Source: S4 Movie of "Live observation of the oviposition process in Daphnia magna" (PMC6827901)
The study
The authors film living water fleas (Daphnia magna) laying eggs, both parthenogenetic eggs and the resting eggs made in sexual reproduction, and use stained sections to examine the process and egg activation. Each ovary holds one resting egg; the two resting eggs of an animal are placed in a protective case, the ephippium.

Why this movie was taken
It is the close-up light-microscope record of a resting egg being laid, alongside a stereo-microscope film of the whole animal. Animals were crowded (up to 100 in 700 ml of medium) to induce resting eggs, and freshly moulted ones were filmed in a dish. Single panel, greyscale transmitted light, no fluorescent marker or stain described. In the matching figure the authors mark ovary, oocyte, egg canal (the passage out of the ovary) and brood chamber, but the two frames seen carry no labels, clock or scale bar. The movie is a series of 30 snapshots; the interval is not stated. The view differs between first and last frames; the reason is not stated.

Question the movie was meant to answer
How does a resting egg leave the ovary, and what happens to its shape and contents meanwhile?

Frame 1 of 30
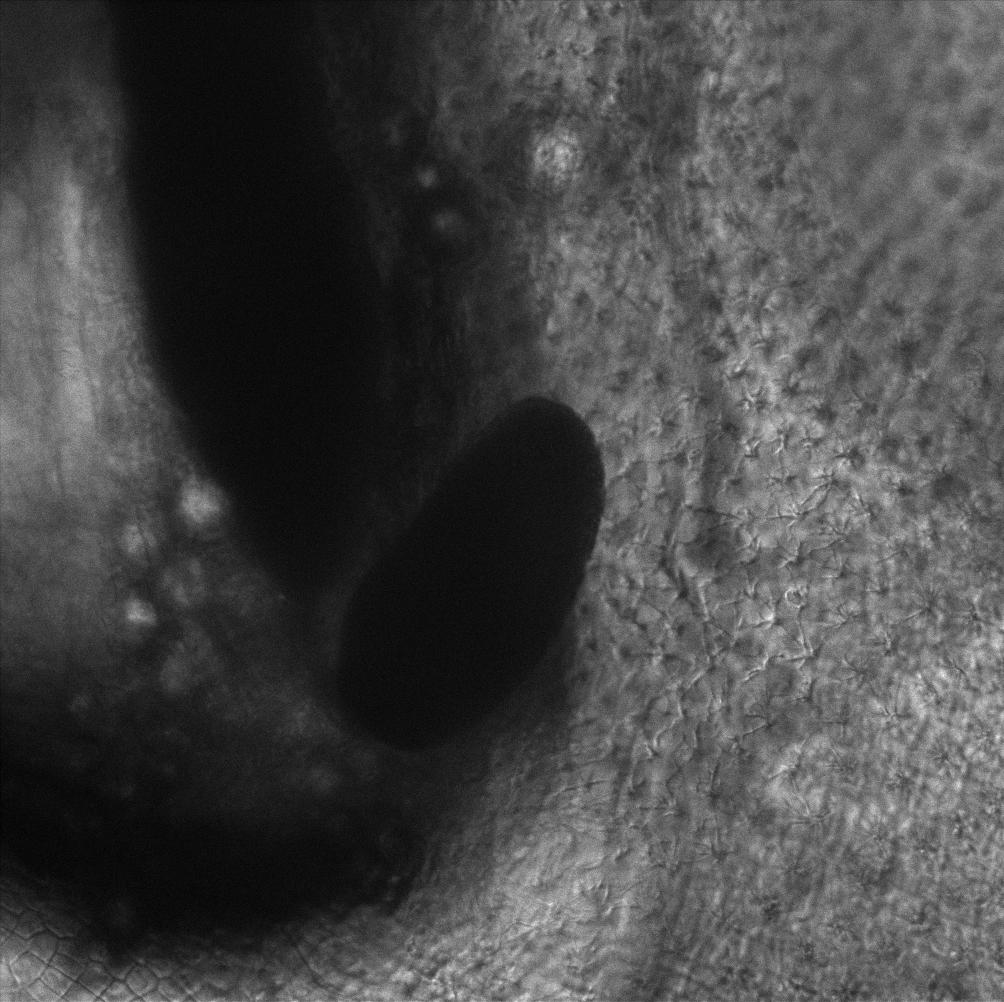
In a sexually reproducing Daphnia, each ovary lies beside the gut and fills a single oocyte with yolk. After the moult, that egg must leave through a narrow egg canal into the dorsal brood chamber, where the newly formed carapace becomes the ephippium enclosing two resting eggs. The movie asks how so bulky a cell gets through, and whether its shape and contents rearrange on the way.

Laying appears to be under way already, or half complete. The long opaque body tapering toward its rear end is most likely the ovary packed with its resting egg; in this unstained animal, dense yolk blocks the light and hides any internal structure. A smooth, equally opaque oval lies against that tapered end, on the brood-chamber side. It is probably egg material that has come out through the canal, with the rest still to follow, but it could be a complete egg laid earlier by the other ovary. No connecting neck can be resolved, so one still cannot decide; the ovary shrinking as the oval grows would favour the first reading.

The starry, textured sheet beside it is probably the carapace wall, and the pale globules near the ovary are probably fat-body cells or lipid droplets.

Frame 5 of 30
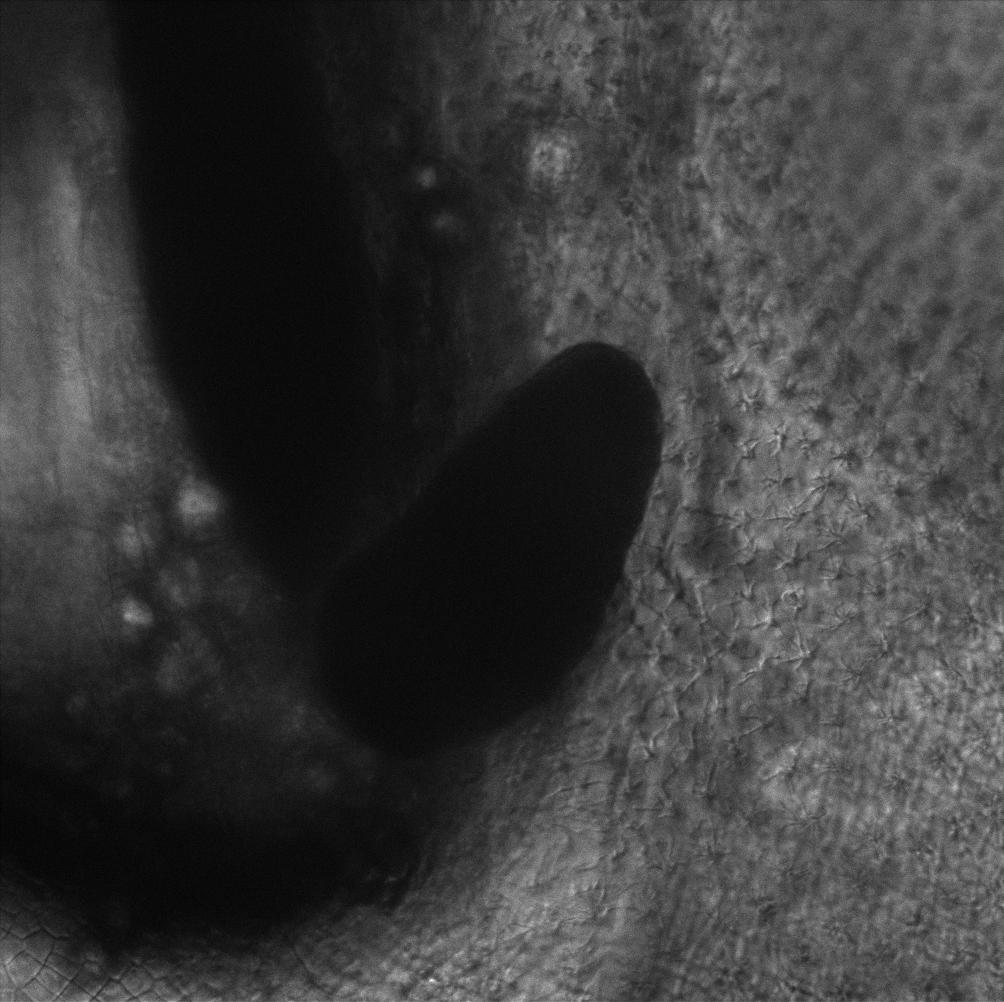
The egg is being squeezed out of the ovary, with its contents still flowing into the part already in the brood chamber. The oval lengthens by nearly a quarter and broadens step by step, its outline now covering about a third more area. Its rounded front advances away from the ovary, by a little more at each later step, while its base stays against the ovary's tapered tip. Nearby tissue landmarks hold still. This favours the first reading from before: one resting egg divided across the canal, not a complete egg already laid. The ovary narrows by only 2-3% at most, too little to serve as evidence yet.

A cell can pass this way only if its surface is still soft and its yolky cytoplasm can flow; the smooth, bulging front suggests it is under pressure from behind. Contraction of the ovary wall or body-fluid pressure probably supplies the push, but neither is visible here. The continuous advance argues against a few strong spasms, though the unknown frame interval could hide brief pulses. The canal itself and any internal rearrangement remain hidden by yolk.

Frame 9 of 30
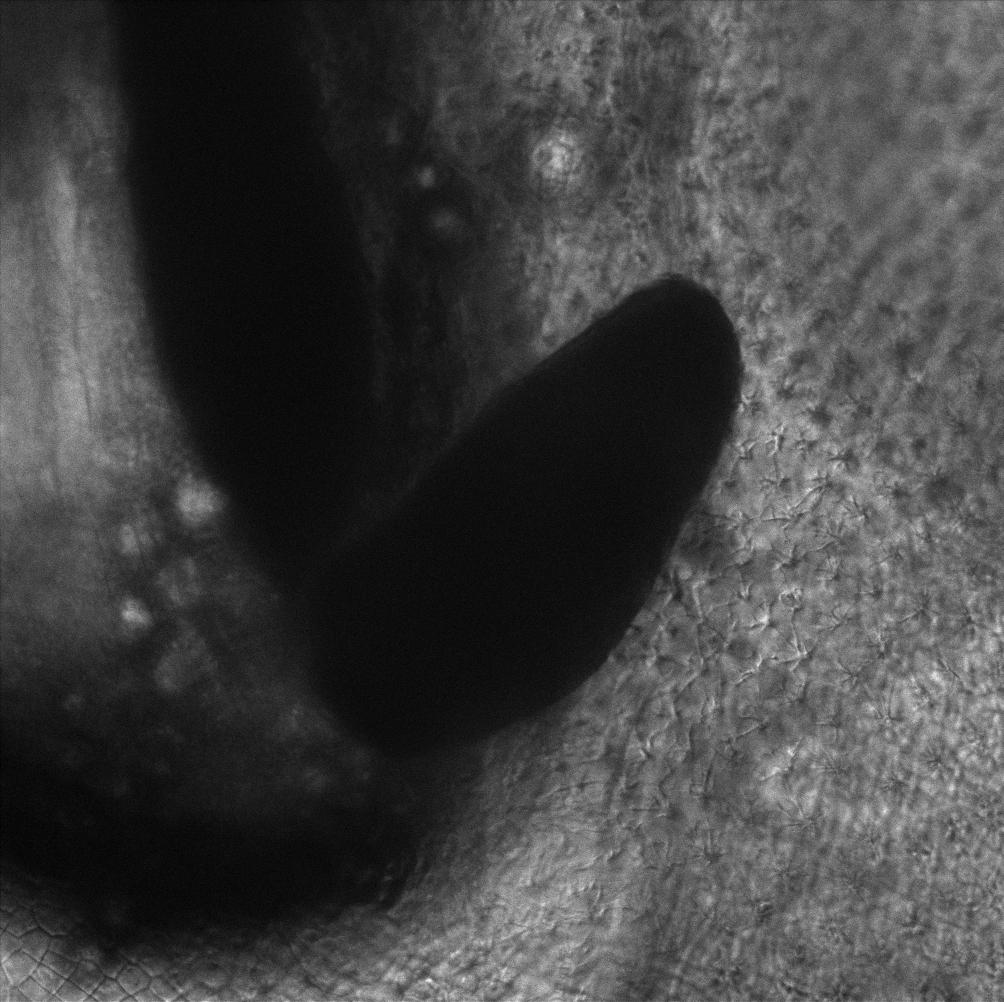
The egg keeps passing into the brood chamber, its front moving slightly farther at each step. The visible ovary narrows only slightly, its inner margin at the end farther from the canal drawing in by about 3% of the ovary's width while the outer margin and tapered tip barely move. If real, this means yolky contents are shifting rearward toward the canal, but the change is close to the blur of the edge. The stronger support for one egg spanning both compartments is still growth of the emerged part from a fixed base.

The emerged part now gains mainly in length, by about a quarter, with much less widening. Its broad base stays where it was while the narrower front advances, as expected if fresh cytoplasm enters near the base and pushes the rest ahead. The chamber walls may help confine it to this elongated form, or the soft surface may simply not yet have rounded up.

The star-patterned sheet and its dark spot hold their places as the egg passes across them, so the egg slides freely through the chamber without dragging the wall. No contraction is visible, leaving the driving force unresolved.

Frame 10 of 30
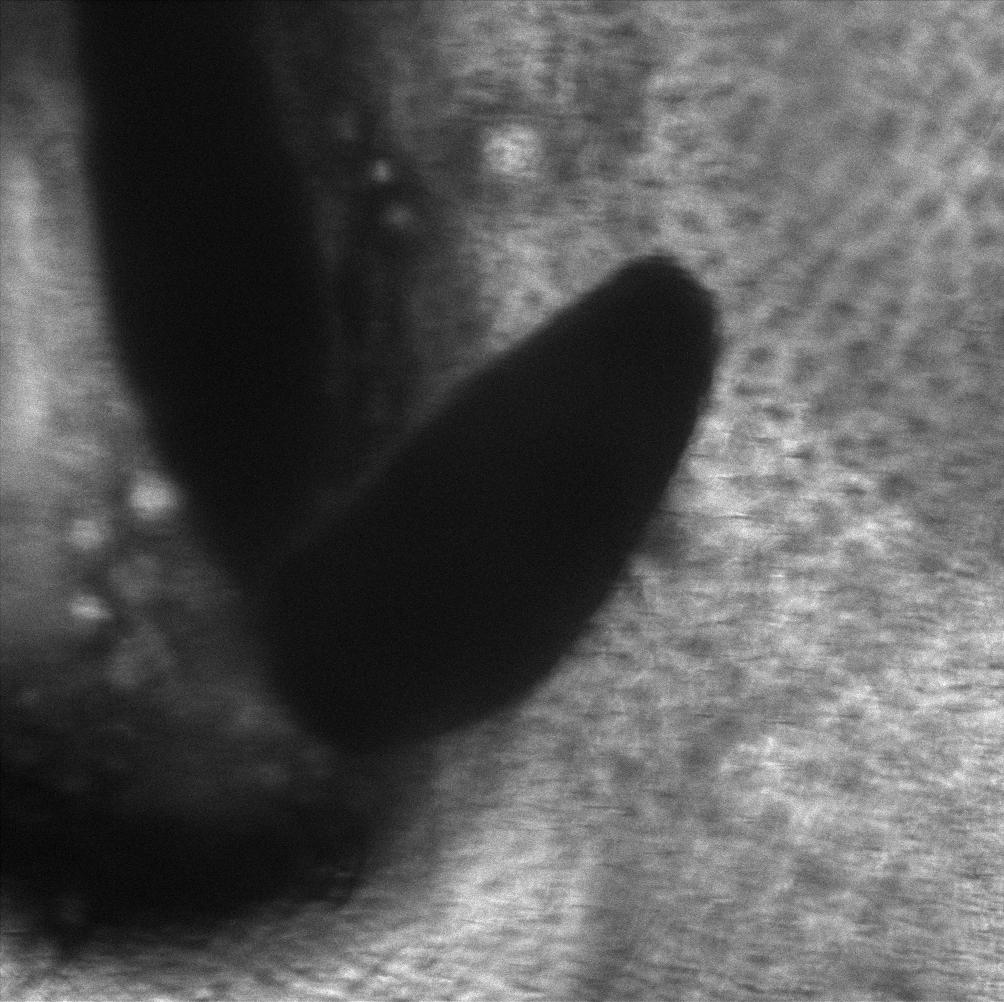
The egg is still moving into the brood chamber, with its emerged part about one-twentieth longer than before. The fat globules, ovary and chamber wall have all shifted together by the same amount, so the animal or the view moved. Measured against those globules, the egg's rounded front has pushed farther from the ovary while its broad base has stayed put. Fresh cytoplasm is therefore probably still entering near the base and driving the front forward, with no sign yet that the egg is pulling free of the canal.

The ovary's outline has hardly changed once the shift is allowed for. A small transfer could be lost within so bulky an organ, so this step neither strengthens nor weakens the slight narrowing seen earlier.

The displacement could reflect a body movement, but a rigid shift is no evidence of ovary contraction. The star-patterned sheet is streaked along the direction of the shift, so its loss of detail is smear from that motion, not a change in the carapace.

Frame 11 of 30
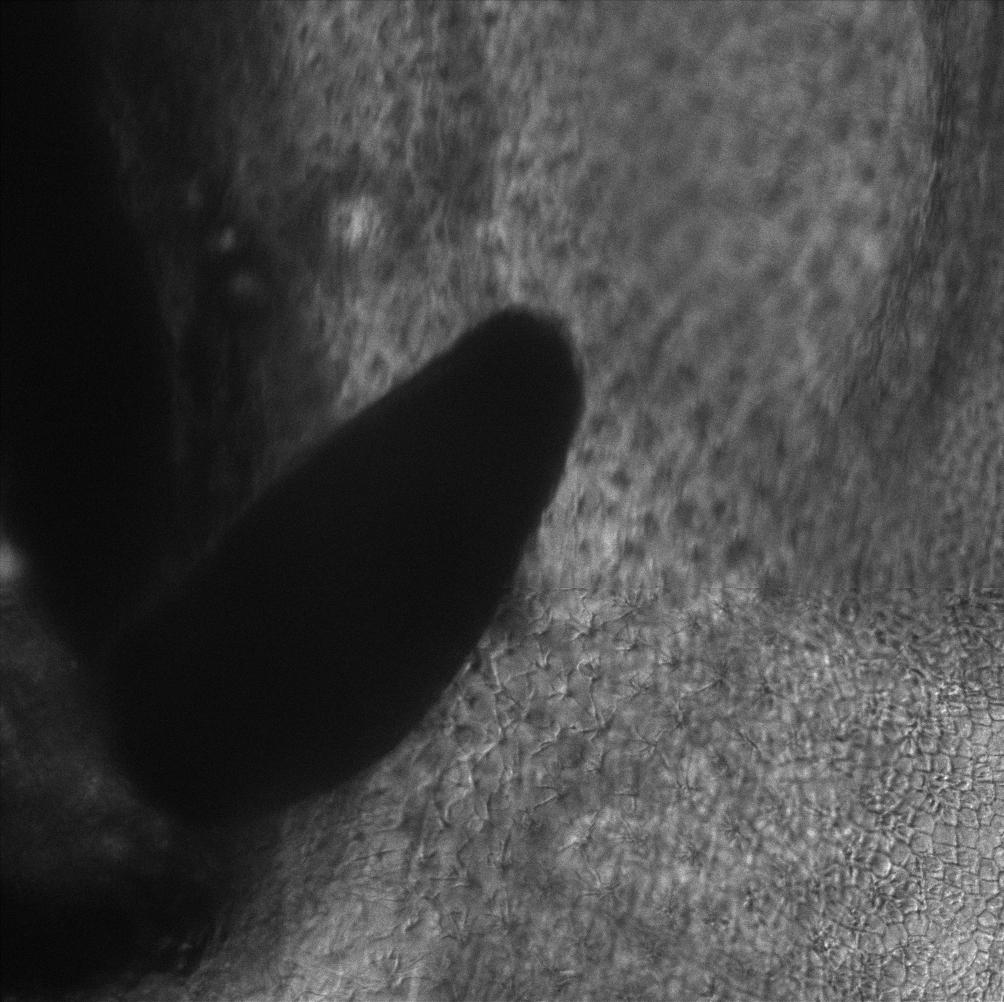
The egg is still advancing into the brood chamber at about its earlier pace, so the large jump of the whole scene did not interrupt laying. Fat globules on both sides of the ovary moved together, so this was a rigid shift of the animal or view. Measured against them, the egg's front moved outward by about one twenty-fifth of the emerged length while its broad base stayed put. The front remains narrower than the base, as expected if yolky cytoplasm is still entering from behind and the soft surface has not rounded up.

Ovary emptying cannot be judged here: its inner margin has barely changed relative to the globules, and much of its outer margin is now out of view.

The shift brings more of the carapace wall into view, where star-shaped figures grade into a polygonal mosaic; motion still smears the half toward the egg's front. The polygons are probably epidermal cell outlines or their cuticular imprint. The stars may be the pillars that link the two carapace layers in this species (PMC3680394). Neither appears distorted beside the passing egg.

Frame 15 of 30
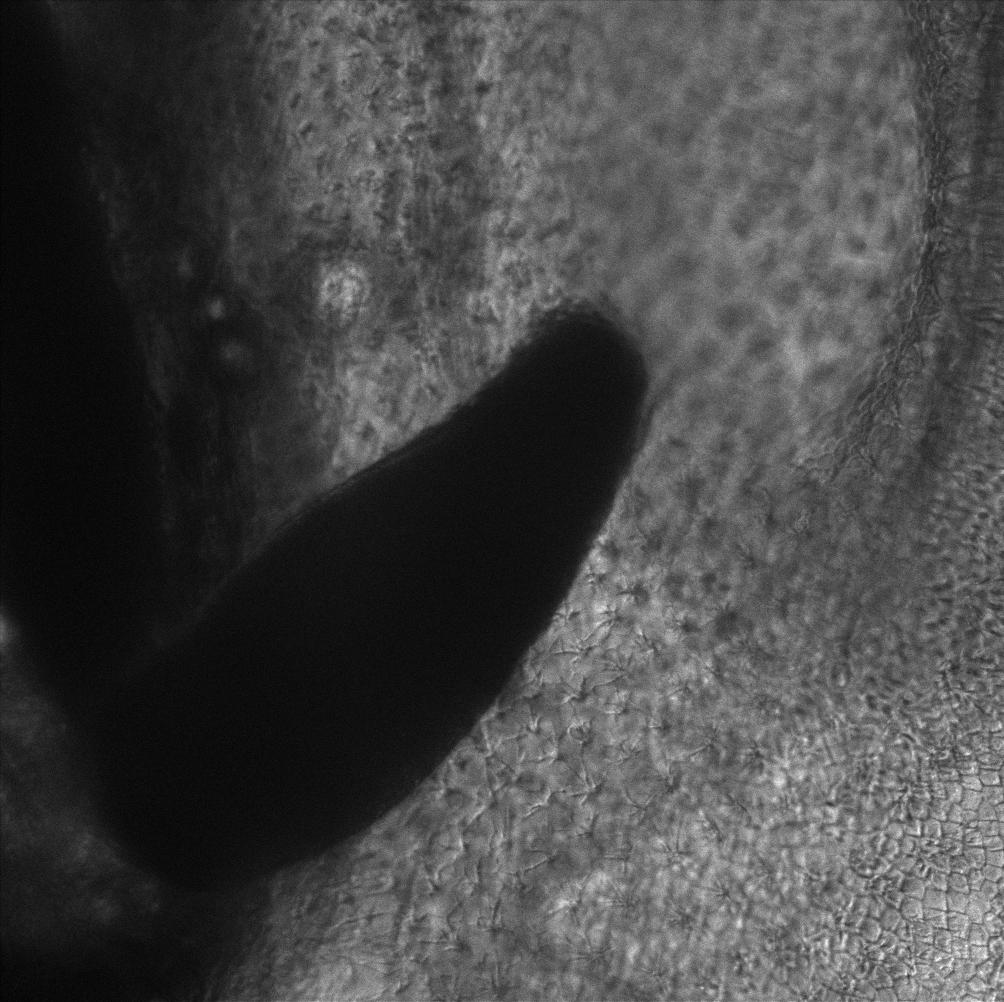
The egg continues through the canal at a broadly even rate: measured against the fat globules, its front advances at every step, by about 4% of the emerged length on average, leaving the emerged part about one-sixth longer overall. The base stays near the ovary tip and the middle hardly widens, so incoming yolky cytoplasm is still converted almost entirely into length. Steady flow suggests sustained pressure rather than strong separate contractions, although the unknown frame interval could conceal short pulses.

The leading end is a rounded, slightly bent nose no wider than before, with a shallow hollow along the side facing the globules. This soft cell is probably moulding to neighbouring tissue, though its own uneven inflow could also bend it. A thin, granular rim is visible at the front; it could be yolk-poor surface cytoplasm or simply the blurred edge of a thick cell.

Most of the visible inner margin of the ovary holds still. Only at the end farthest from the canal does it draw in slightly, the first hint that the yolk is being withdrawn from that end.

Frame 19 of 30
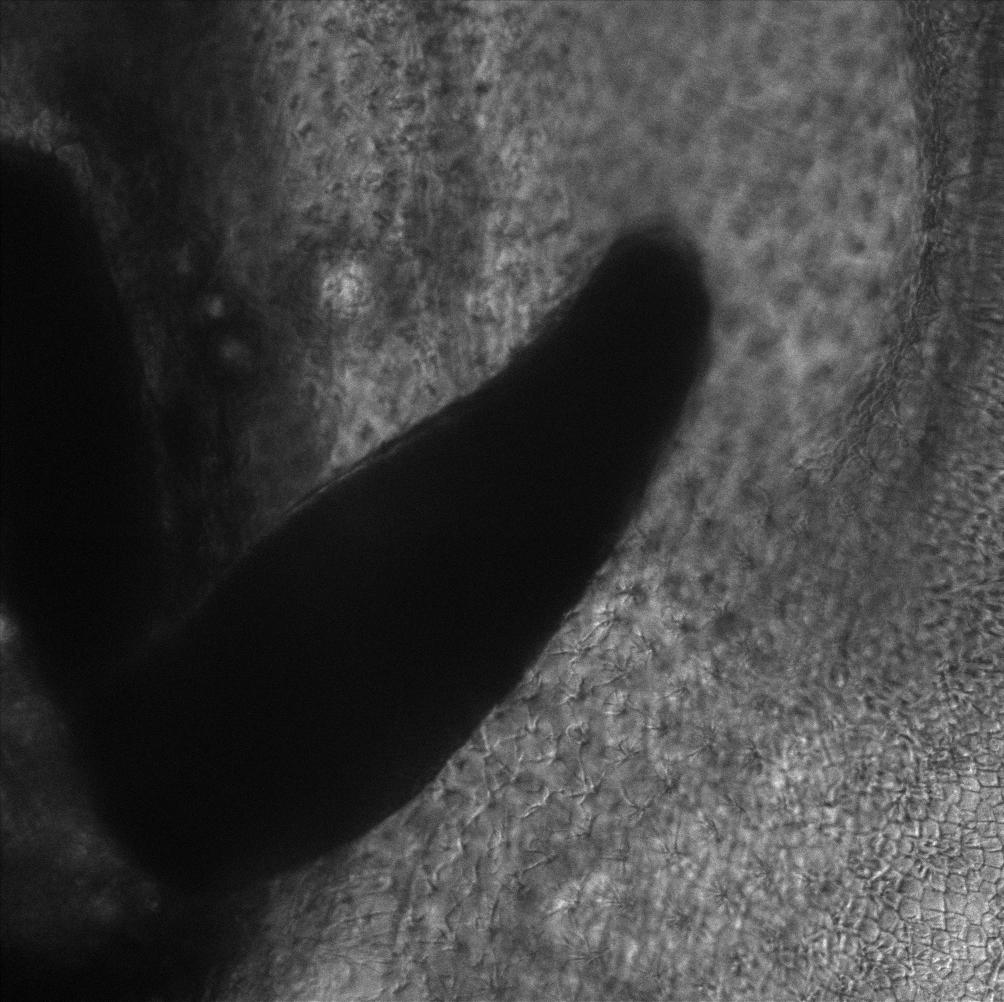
The ovary is emptying lengthwise: the egg's trailing end is sliding toward the canal as its front advances into the brood chamber. Yolk that ran beyond the view now ends in a smooth, rounded cap, which appears by frame 17 and keeps retreating, leaving more translucent tissue behind. Meanwhile the emerged part lengthens by roughly one-seventh, with its base still at the ovary tip. Loss at one end coupled to gain at the other is strong evidence for one egg spanning both compartments.

This explains why most of the ovary's inner margin hardly moved earlier: the yolk column slides away from the far end instead of thinning along its length. The ovary wall probably closes down behind the egg, by contraction or body-fluid pressure, but no squeezing wave is visible.

The emerged nose extends further and the hollow on its globule-facing side deepens, so the soft cell has not rounded up. The granular rim around the front persists with about the same breadth; it moves with the nose, but blur at the edge of a thick cell would do so too.

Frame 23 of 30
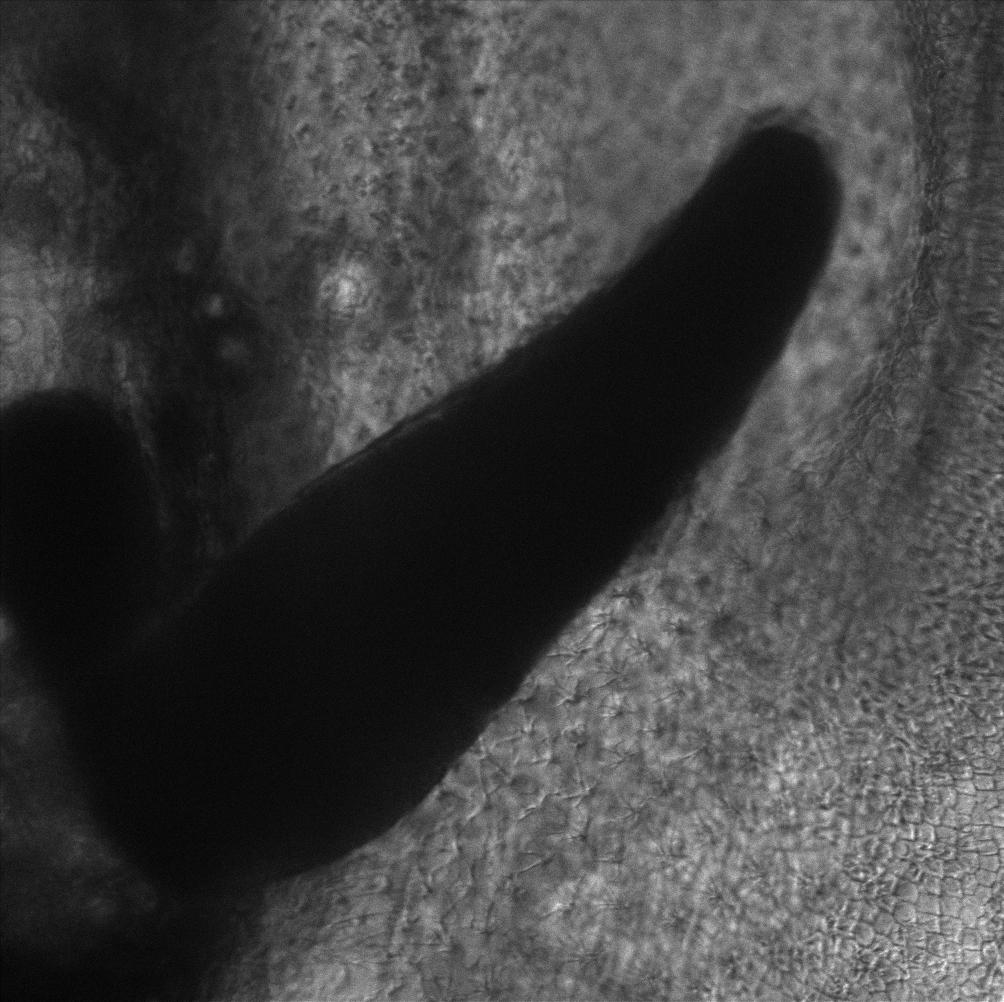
The egg is now mostly through. The part still in the ovary has shortened to a little over half its previous visible length, while the emerged part has grown by roughly one-fifth. The trailing cap stays smooth and rounded, and the column behind the canal shortens with hardly any thinning, so the egg withdraws as one cohesive mass rather than being pinched or draining out unevenly.

For three steps the rear retreats about one and a half times as fast as the front advances, then both roughly double their movement in the last one. A nearly incompressible, yolk-filled cell should behave this way: a narrow column feeds a broader body in the chamber, so the front need not move as far as the rear. The shared jump could mean that drag falls or pressure rises, but a longer interval between these two snapshots is the simplest explanation. Translucent tissue with small globules now occupies the vacated space, but I see no constriction of the ovary wall.

The emerged part keeps its bend: the hollow on the globule-facing side stays about as deep for the egg's length as before. The soft cell therefore neither springs straight nor rounds up.

